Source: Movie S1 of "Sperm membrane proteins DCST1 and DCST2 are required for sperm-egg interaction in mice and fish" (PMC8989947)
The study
The authors study DCST1 and DCST2, multi-pass membrane proteins made mainly in the testis. They make knockout mice and zebrafish, and examine how sperm from the knockout males behave with wild-type eggs.

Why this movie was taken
It accompanies the mouse in vitro fertilization (IVF) test. Sperm from Dcst1 knockout males (Dcst1 d1/d1, a 1-bp deletion in exon 1 that causes a frameshift) were incubated with wild-type eggs that still had their cumulus cells at the start and were not stripped of the zona pellucida (the egg coat). The view is a single panel of transmitted light, with no fluorescent marker, so the grey or tinted shades do not report any protein. Several eggs are in the field. The paper's still pictures of this test were taken after 8 h of incubation; the movie's own time point, frame interval and scale are not stated, and no clock or scale bar is seen in the first and last frames.

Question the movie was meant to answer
After incubation with Dcst1 knockout sperm, what do the eggs look like, and where are the sperm and what are they doing?

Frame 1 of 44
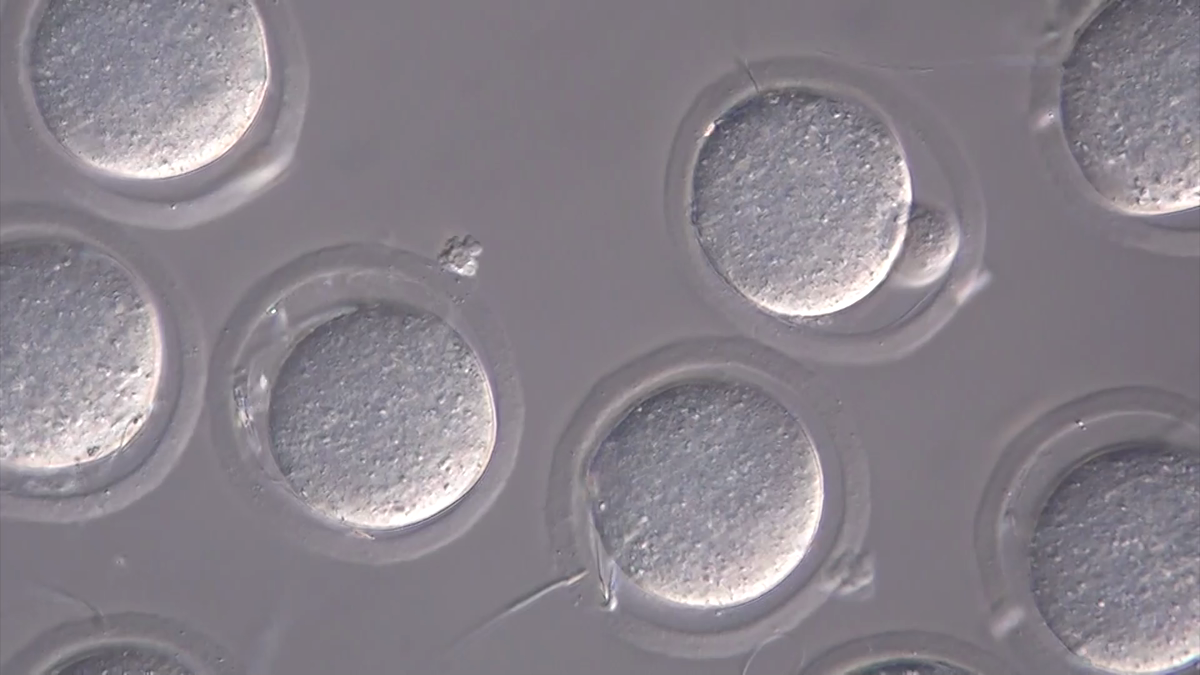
These are mouse eggs meeting sperm that lack DCST1. Each egg sits inside its zona pellucida, the glycoprotein coat, with a fluid-filled perivitelline space between coat and plasma membrane. Normally a capacitated, acrosome-reacted sperm swims through the zona, then binds and fuses with the egg membrane (sperm IZUMO1 pairing with egg JUNO is the known adhesion step). Fusion triggers calcium oscillations, release of the second polar body and formation of two pronuclei, while cortical granule release and loss of JUNO help keep further sperm out. The assay therefore asks where sperm lacking DCST1 stop: at the cumulus, the zona or the egg membrane.

The cumulus has already dispersed, leaving only small clumps on some zonae. The eggs look intact and uncleaved, with evenly granular cytoplasm and no clear pronuclei in this focal plane, so nothing here indicates fertilization. One egg carries a polar body, which alone cannot separate an unfertilized egg from an activated one. Beside the left-central egg, several slender, refractile structures lie inside the zona, probably sperm that have crossed it and remain unfused. In the polar-body egg, a small refractile oval is wedged between egg and coat, close to a filament that crosses the zona; it is probably a sperm head inside the coat. A few thin filaments at other zonae look like flagella. A single frame cannot show whether any are beating; the following frames can.

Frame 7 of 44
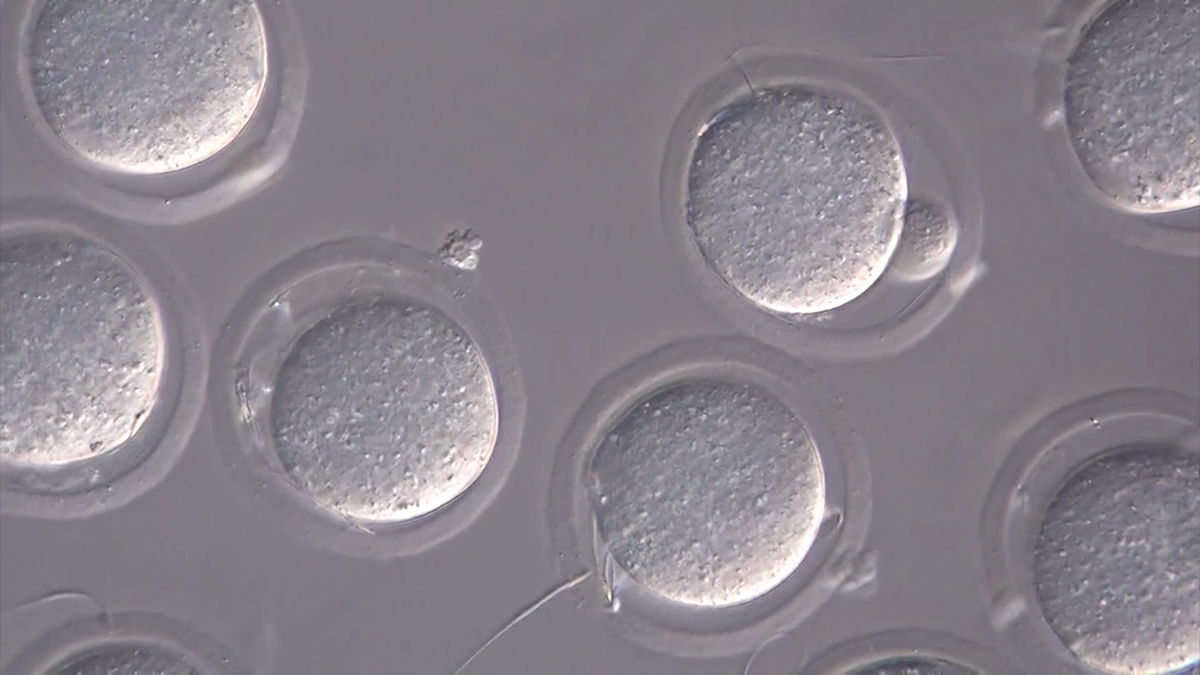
Sperm lacking DCST1 are alive and moving inside the zona, so they can penetrate the egg coat and still power their flagella. In the perivitelline space of the left-central egg, fine filaments change position from frame to frame along the egg surface. A slender filament comes into view briefly within the coat of the egg to its left, and another bends beside a blurred, denser body inside the coat of the lower-right egg. At the lower-middle egg, a filament shifts along the membrane beside a fixed bright form, and by now a curved one also lies against the far side, where none was clear before. In the polar-body egg, the oval, probable sperm head stays put while a slender streak running from it along the egg surface brightens and dims, as a bending midpiece would.

Outside, the flagellum at the lower-left egg's zona curls actively, probably from a sperm held at the coat. The long flagellum at the lower-middle egg's zona only tilts once, with its inner end fixed, so it may be barely motile. Some bright structures beside the left-central egg stay put, so they may be attached or immotile sperm, or debris. The unknown frame interval prevents measuring beat rate. No sperm is seen entering an egg, and the cytoplasm is unchanged. This favours a block at the egg membrane, but cannot separate failed binding from failed fusion.

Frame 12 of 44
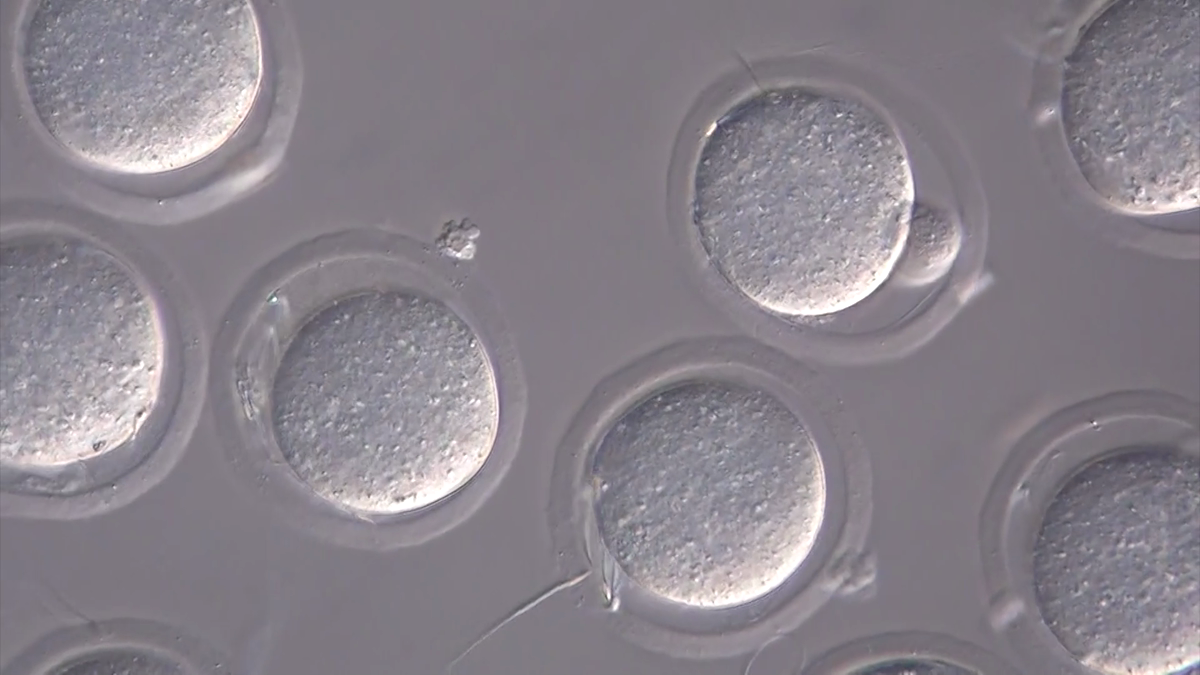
Sperm lacking DCST1 keep beating inside the egg coats without any visible progress into an egg. The curved form that lay against the far side of the lower-middle egg dwindles and is absent by frame 12, so it had not settled there in this focal plane; it probably swung or tilted out of focus. In the left-central egg's perivitelline space, a fine filament lies along the egg, straightens, fades and reappears, as expected of a beating flagellum, while the brighter structures beside it stay fixed.

At the egg with the polar body, a filament crossing the zona swings back and forth. It meets the egg surface where the flickering streak from the oval head ends, so head, midpiece and zona-crossing tail may belong to one sperm that has reached the membrane with its tail still in the coat. That would be the usual route: in mouse IVF the head commonly works against the membrane while the tail is still trapped in the zona [PMC12894720]. That egg and the left-central one shift slightly in different directions while the lower-middle egg stays still. This rules out simple stage drift, and flagellar pushing is a likely cause, though fluid flow could contribute. Egg cytoplasm and the polar body look unchanged, so fertilization remains unsupported.

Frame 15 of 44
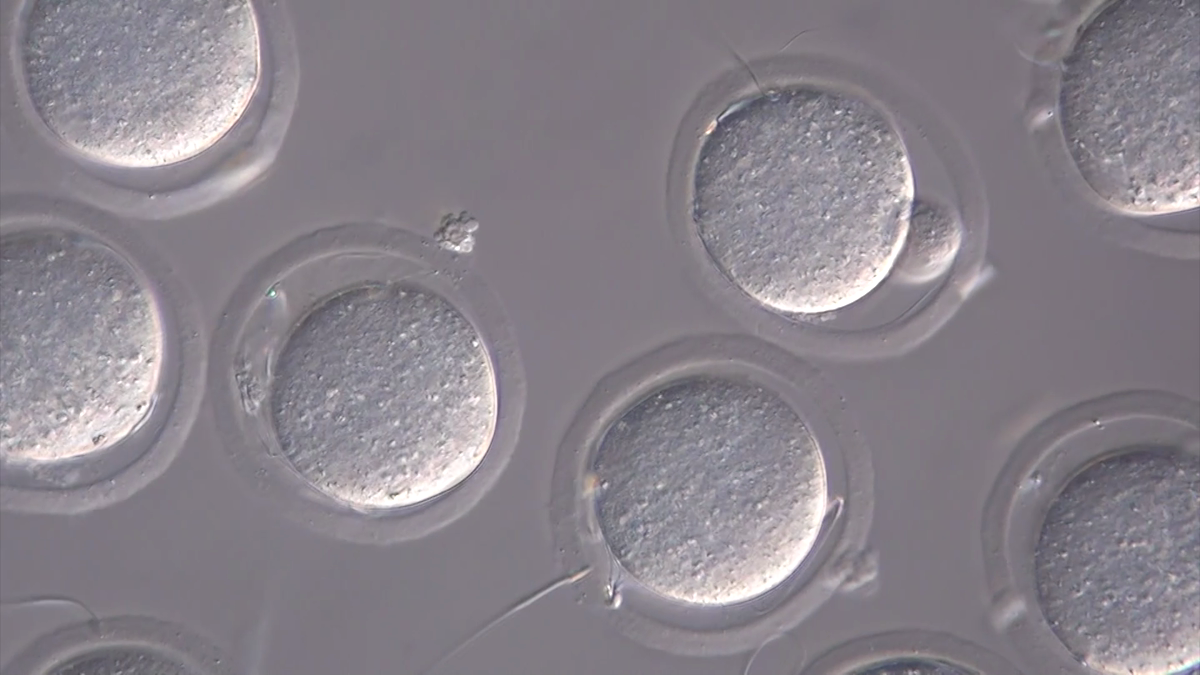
Sperm lacking DCST1 stay trapped but motile in the perivitelline space. At the lower-middle egg, a curved, sperm-like form is back against the far side, faint at first and then clear in the last two frames, in the same place as before. It was probably the same sperm, or another, bending through the focal plane. In the left-central egg's space, fine filaments run under the zona on the side away from the fixed bright structures, so moving sperm reach more than one part of the space. A slender form also reappears along the neighbouring egg to its left.

In mouse eggs watched during IVF, a fertilizing sperm beats against the membrane for about two minutes, then its tail stops for good shortly before the membranes merge and the head is drawn in [PMC4990900]. Tails that keep moving here therefore suggest sperm that have not fused, though they could be bound. Outside, the flagellum at the lower-left zona still curls, whereas the long one at the lower-middle egg hardly moves. Egg cytoplasm and the polar body show no change, so fertilization remains unsupported.

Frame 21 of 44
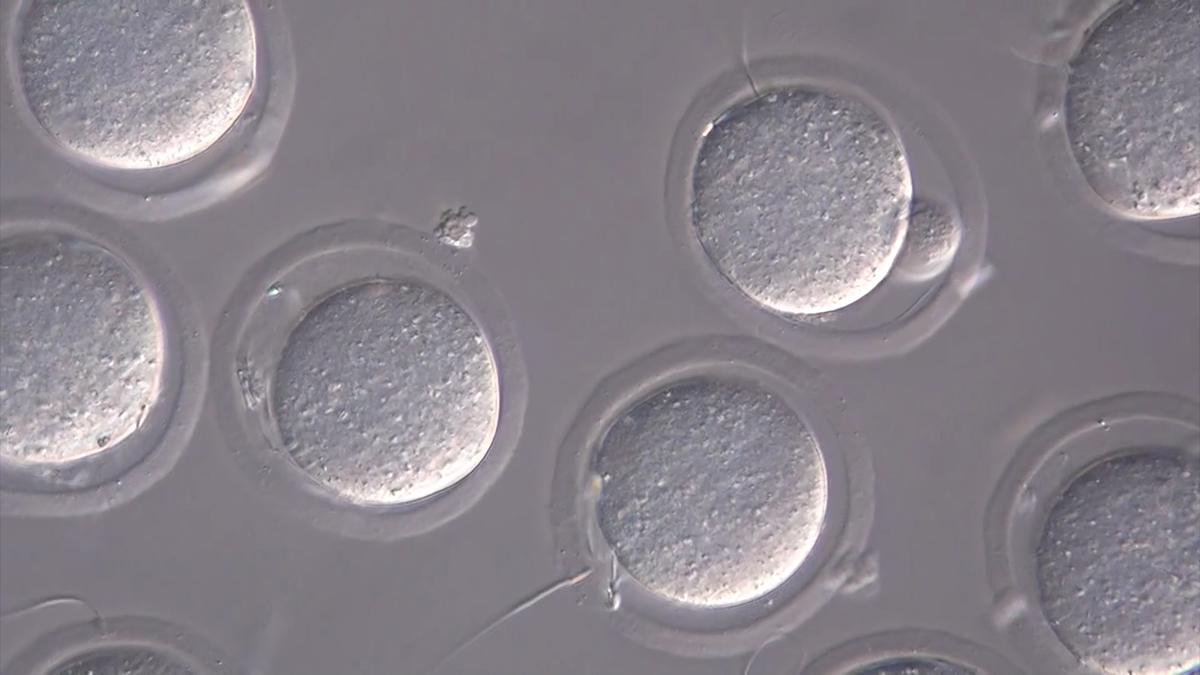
Sperm lacking DCST1 continue to beat beside the eggs, and none is seen being taken up. At the lower-middle egg, the curved form against the far side shrinks to a short projection over the next few frames and is gone by the end. It probably bent or turned out of focus, as it did before, because the egg surface where it lay shows no bulge or other change. At the lower-right egg, the blurred, denser body inside the coat shifts a little along the space and back while a thin filament and a small bright point come and go beside it, so that sperm is moving without reaching and holding the membrane in view. Slender forms also come and go along the far-left egg.

The flagellum crossing the zona of the polar-body egg swings from slanted to nearly upright, while the oval head just inside stays at the same place on the egg and the streak between them flares and fades. This sperm still has power but makes no clear headway. A fine straight line below the polar body does not move; it could be an immotile tail or a fold in the coat. Egg cytoplasm and the polar body are unchanged, consistent with persistent failure at the egg membrane.

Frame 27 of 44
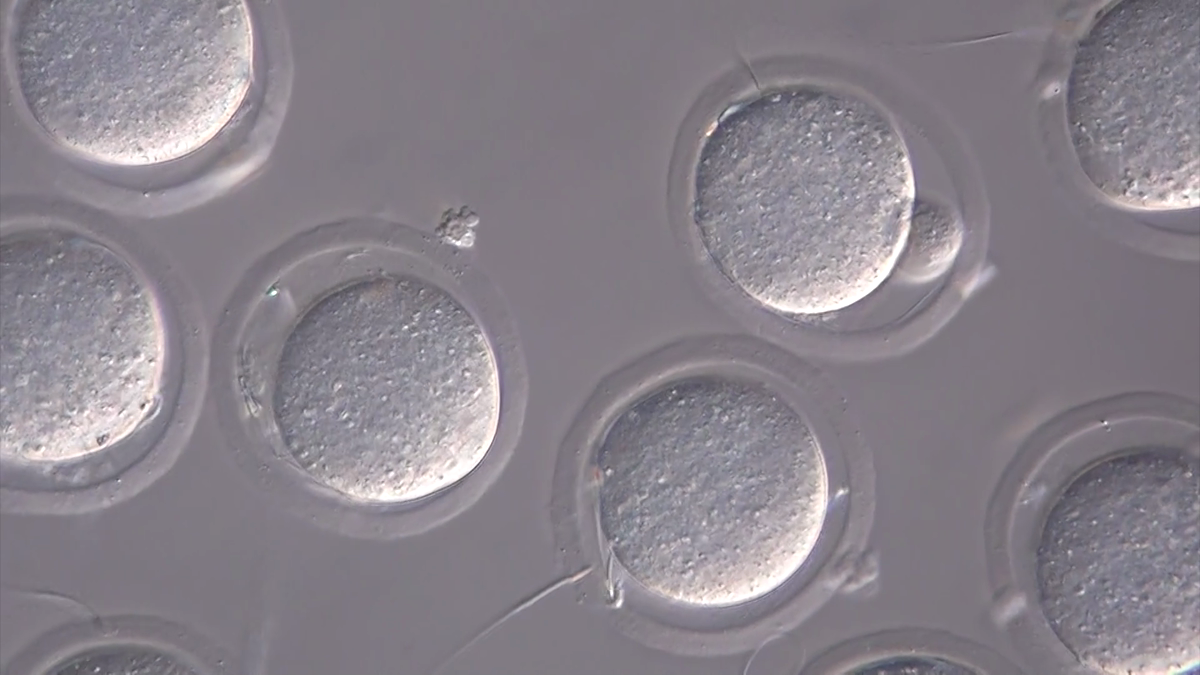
Sperm lacking DCST1 still power their flagella at several eggs, both at the coat and inside it, and again none is taken up. At the lower-middle egg, a slender form returns to the far side of the perivitelline space, looks longest midway, and is a short bright form by the end. This is its third appearance in the same place, each about ten frames after the last. Such regular return fits a tail bending from a sperm that stays put at least as well as a sperm circling past, and it does not fit one fused and immobilised; the unknown frame interval hides the true beat.

At the upper-right egg, a long, nearly straight flagellum returns to focus outside the zona, as in the opening frames, probably from a sperm whose head is at the coat. The flagellum at the polar-body egg moves between upright and slanted. The oval head just inside that coat holds its place on the egg while the streak beside it brightens repeatedly, so this is probably one sperm pinned at the membrane with a beating midpiece. Egg cytoplasm and the polar body remain unchanged, so the evidence still favours a block after zona penetration, without separating binding from fusion.

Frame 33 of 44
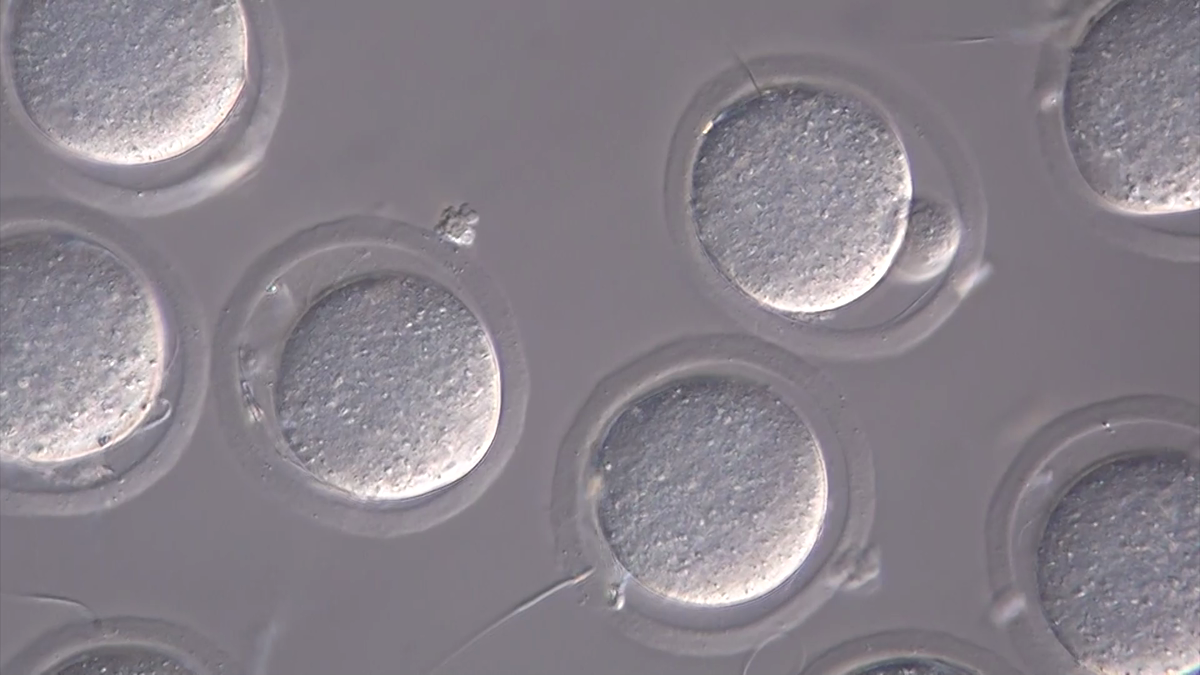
Sperm lacking DCST1 keep beating in the perivitelline space, now most clearly at the far-left and lower-right eggs, and no egg takes one up. At the far-left egg, a long curved filament appears midway, running from a blurred bright end near the inner face of the coat toward the egg edge, then fades. In the last frame a short hook shows instead farther along the egg edge, where similar hooks came and went earlier, so either two sperm or two parts of one long tail lie in that space. At the lower-right egg, a form inside the coat alternates between a thin line, a bright spot and a hook that briefly reaches the egg edge, then lies as a thin curve away from it, so any contact there was either transient or only overlap in the image.

At the lower-middle egg, the form on the far side is still present at frame 28 and then gone, again leaving no visible change in the egg surface. The flagellum at the polar-body egg's zona still swings between slanted and upright without headway, and the head inside stays in place. The straight line below the polar body stays fixed, so it remains either an immotile tail or a coat fold. Cytoplasm is unchanged, consistent with sperm that cross the coat but do not fuse; failed binding remains possible.

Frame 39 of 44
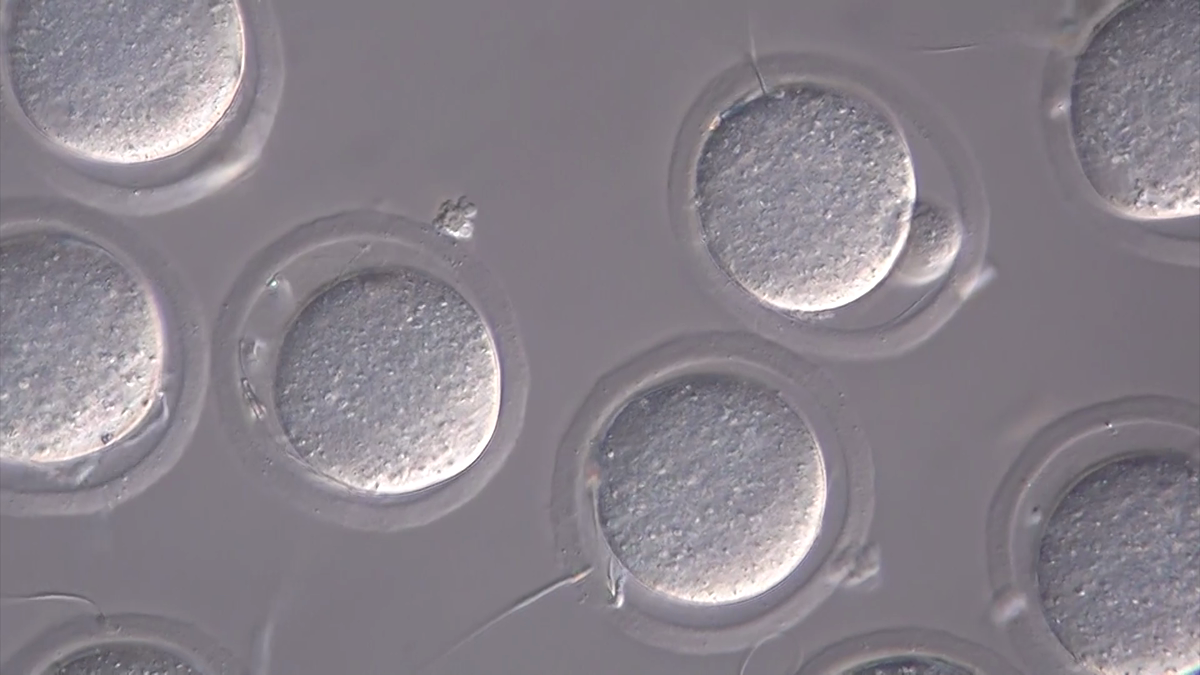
Sperm lacking DCST1 keep bending vigorously beside the far-left egg yet stay in the same part of the perivitelline space. A long filament curves from a bright end near the coat to the egg edge, while a hook comes and goes farther along that edge; at frame 38 both show at once, so there may be two sperm, or one tail seen in two parts. The bright end lies away from the membrane, so if it is the head, this sperm is confined in the space rather than bound to the egg. At the lower-right egg, by contrast, a sperm travels: its blurred body slides along the space by roughly an eighth of an egg diameter between frames 35 and 39, and so is not anchored there.

At the lower-middle egg, the slender form on the far side returns for a fourth time, flickers and disappears, while the filament beside the fixed bright form on the opposite side goes on shifting along the membrane. In the polar-body egg, the resolved oval head keeps its place against the egg while its streak brightens and the zona-crossing tail swings. This is the best candidate for a bound but unfused sperm, although a head wedged in the narrow space could look the same. No sperm is seen entering, and the eggs remain uncleaved without clear pronuclei, so these motile sperm still appear stalled after crossing the zona.

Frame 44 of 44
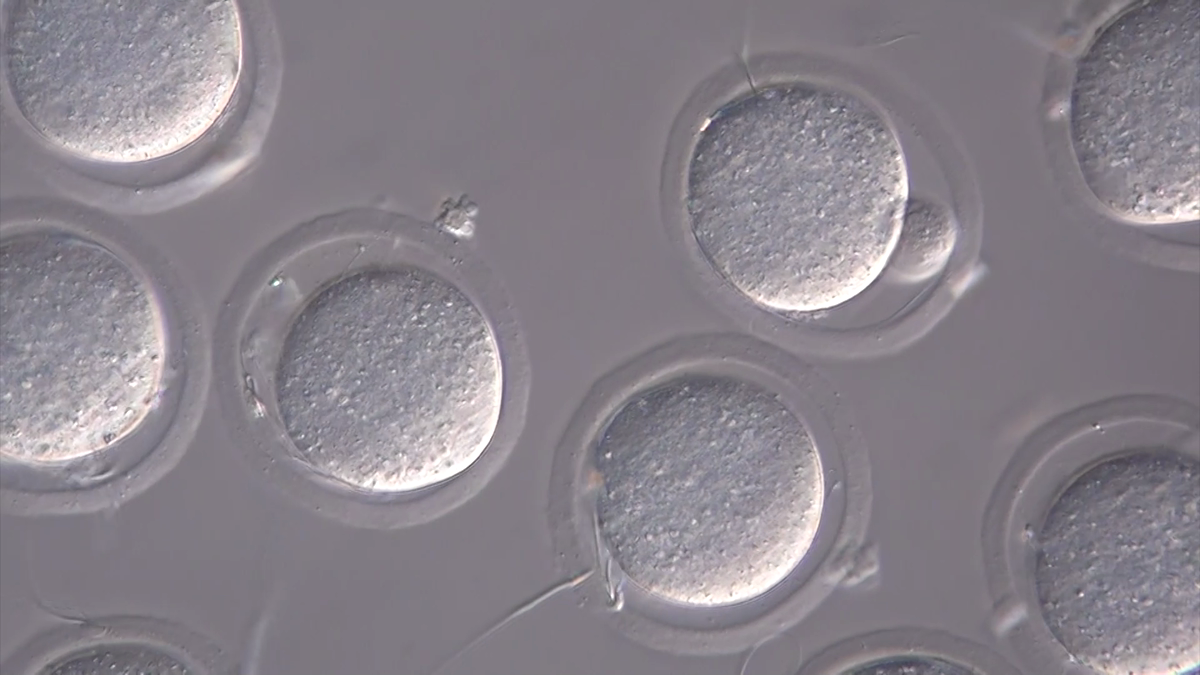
Sperm lacking DCST1 are still beating inside the egg coats at the end of the movie, and no egg has visibly taken one up. At the lower-middle egg, the filament near the fixed bright form lengthens along the membrane, shortens, then extends again, as a tail would if its head were bound to the egg or merely trapped. At the far-left egg, a filament straightens between its bright end near the coat and the egg edge while the hook shows beyond it, then fades, and a new short curve forms at the same place in the last frame. At the lower-right egg, the body that was sliding along the space slows and stays near one spot.

The polar-body egg shifts slightly together with its coat and polar body while the flagellum in its zona swings and the oval head stays in place on the egg; the lower-middle egg barely moves. Flagellar force probably contributes.

Cytoplasm stays evenly granular, without clear pronuclei or cleavage. The movie therefore supports a block after zona penetration, with motility retained. Other work on mouse sperm lacking DCST1 and DCST2 places the defect at fusion, after binding [PMC8055269], but this movie alone cannot separate these steps, and it has no wild-type comparison.

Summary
Mouse sperm must pass the cumulus and zona pellucida, then bind and fuse with the egg membrane. Fusion normally starts egg activation and the blocks to further sperm. The movie gives no time scale, so I use frame numbers. In frame 1 the cumulus has mostly dispersed, and the eggs are intact, with slender sperm-like forms inside the left-central egg's coat and a probable sperm head inside the polar-body egg's coat. From frames 1 to 21, filaments of sperm lacking DCST1 move in the perivitelline spaces of the left-central, far-left, lower-middle and lower-right eggs, and tails swing at the lower-left and polar-body zonae; the long tail outside the lower-middle egg hardly moves after tilting early on. From frames 27 to 39, bending filaments are clearest beside the far-left egg, and a form recurs on the lower-middle egg's far side about every ten frames. In frames 35 to 40, a sperm slides along inside the lower-right coat. In the polar-body egg, the head holds its place throughout while its tail beats. No sperm is seen entering an egg. Cytoplasm stays granular and uncleaved, without clear pronuclei. The sperm therefore stay motile but appear stalled between coat and egg.

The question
The eggs look intact, uncleaved and apparently unfertilized throughout (compare frames 1 and 44). One has a visible polar body, which does not by itself show activation. Sperm lacking DCST1 lie at the zonae and in the perivitelline space, and many of their tails still beat (frames 12, 21, 33 and 44; the far-left egg is clearest at 29 to 39). The movie answers clearly that motile sperm are present inside the coat. It answers only partly about fertilization, because one focal plane can miss pronuclei or a fused sperm. It cannot separate failed binding from failed fusion, and it includes no wild-type control. Other work finds that mouse sperm lacking DCST1 and DCST2 bind the egg membrane but do not fuse [PMC8055269].

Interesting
Several sperm-like forms share the left-central egg's perivitelline space. The egg may never have set up its blocks to further sperm because none fused. But about half of normally fertilized eggs in standard mouse IVF also hold two to nine penetrated sperm [PMC12894720], so a crowd alone is weak evidence. I am moderately confident of the accumulation, less so of the cause. Count DNA-stained sperm in confocal stacks, and assay ZP2 cleavage and surface JUNO against wild-type and Izumo1-null sperm.

In the polar-body egg, an oval head stays at one place on the egg for all 44 frames while a streak beside it flares and a filament in the zona swings. This may be one sperm bound without fusing, its tail caught in the coat, or a head merely wedged. Confidence that it is a head is fairly high, in binding moderate to low. Filaments at the far-left and lower-middle eggs are harder to read because their heads are unresolved. Image zona-free eggs at high speed with labelled heads, and test for Hoechst transfer from preloaded eggs.

Eggs move independently: the left-central egg and its coat travel about a seventh of an egg diameter one way, slowing later, and the upper-left egg also travels, while the lower-middle egg barely moves. One-way, slowing travel suggests settling or fluid flow. The polar-body egg instead wobbles back and forth by a few hundredths of its diameter, which fits flagellar pushing better. Confidence in the motion is high, in its cause low. Track sperm-free eggs, or eggs with immobilised sperm, in the same dish.

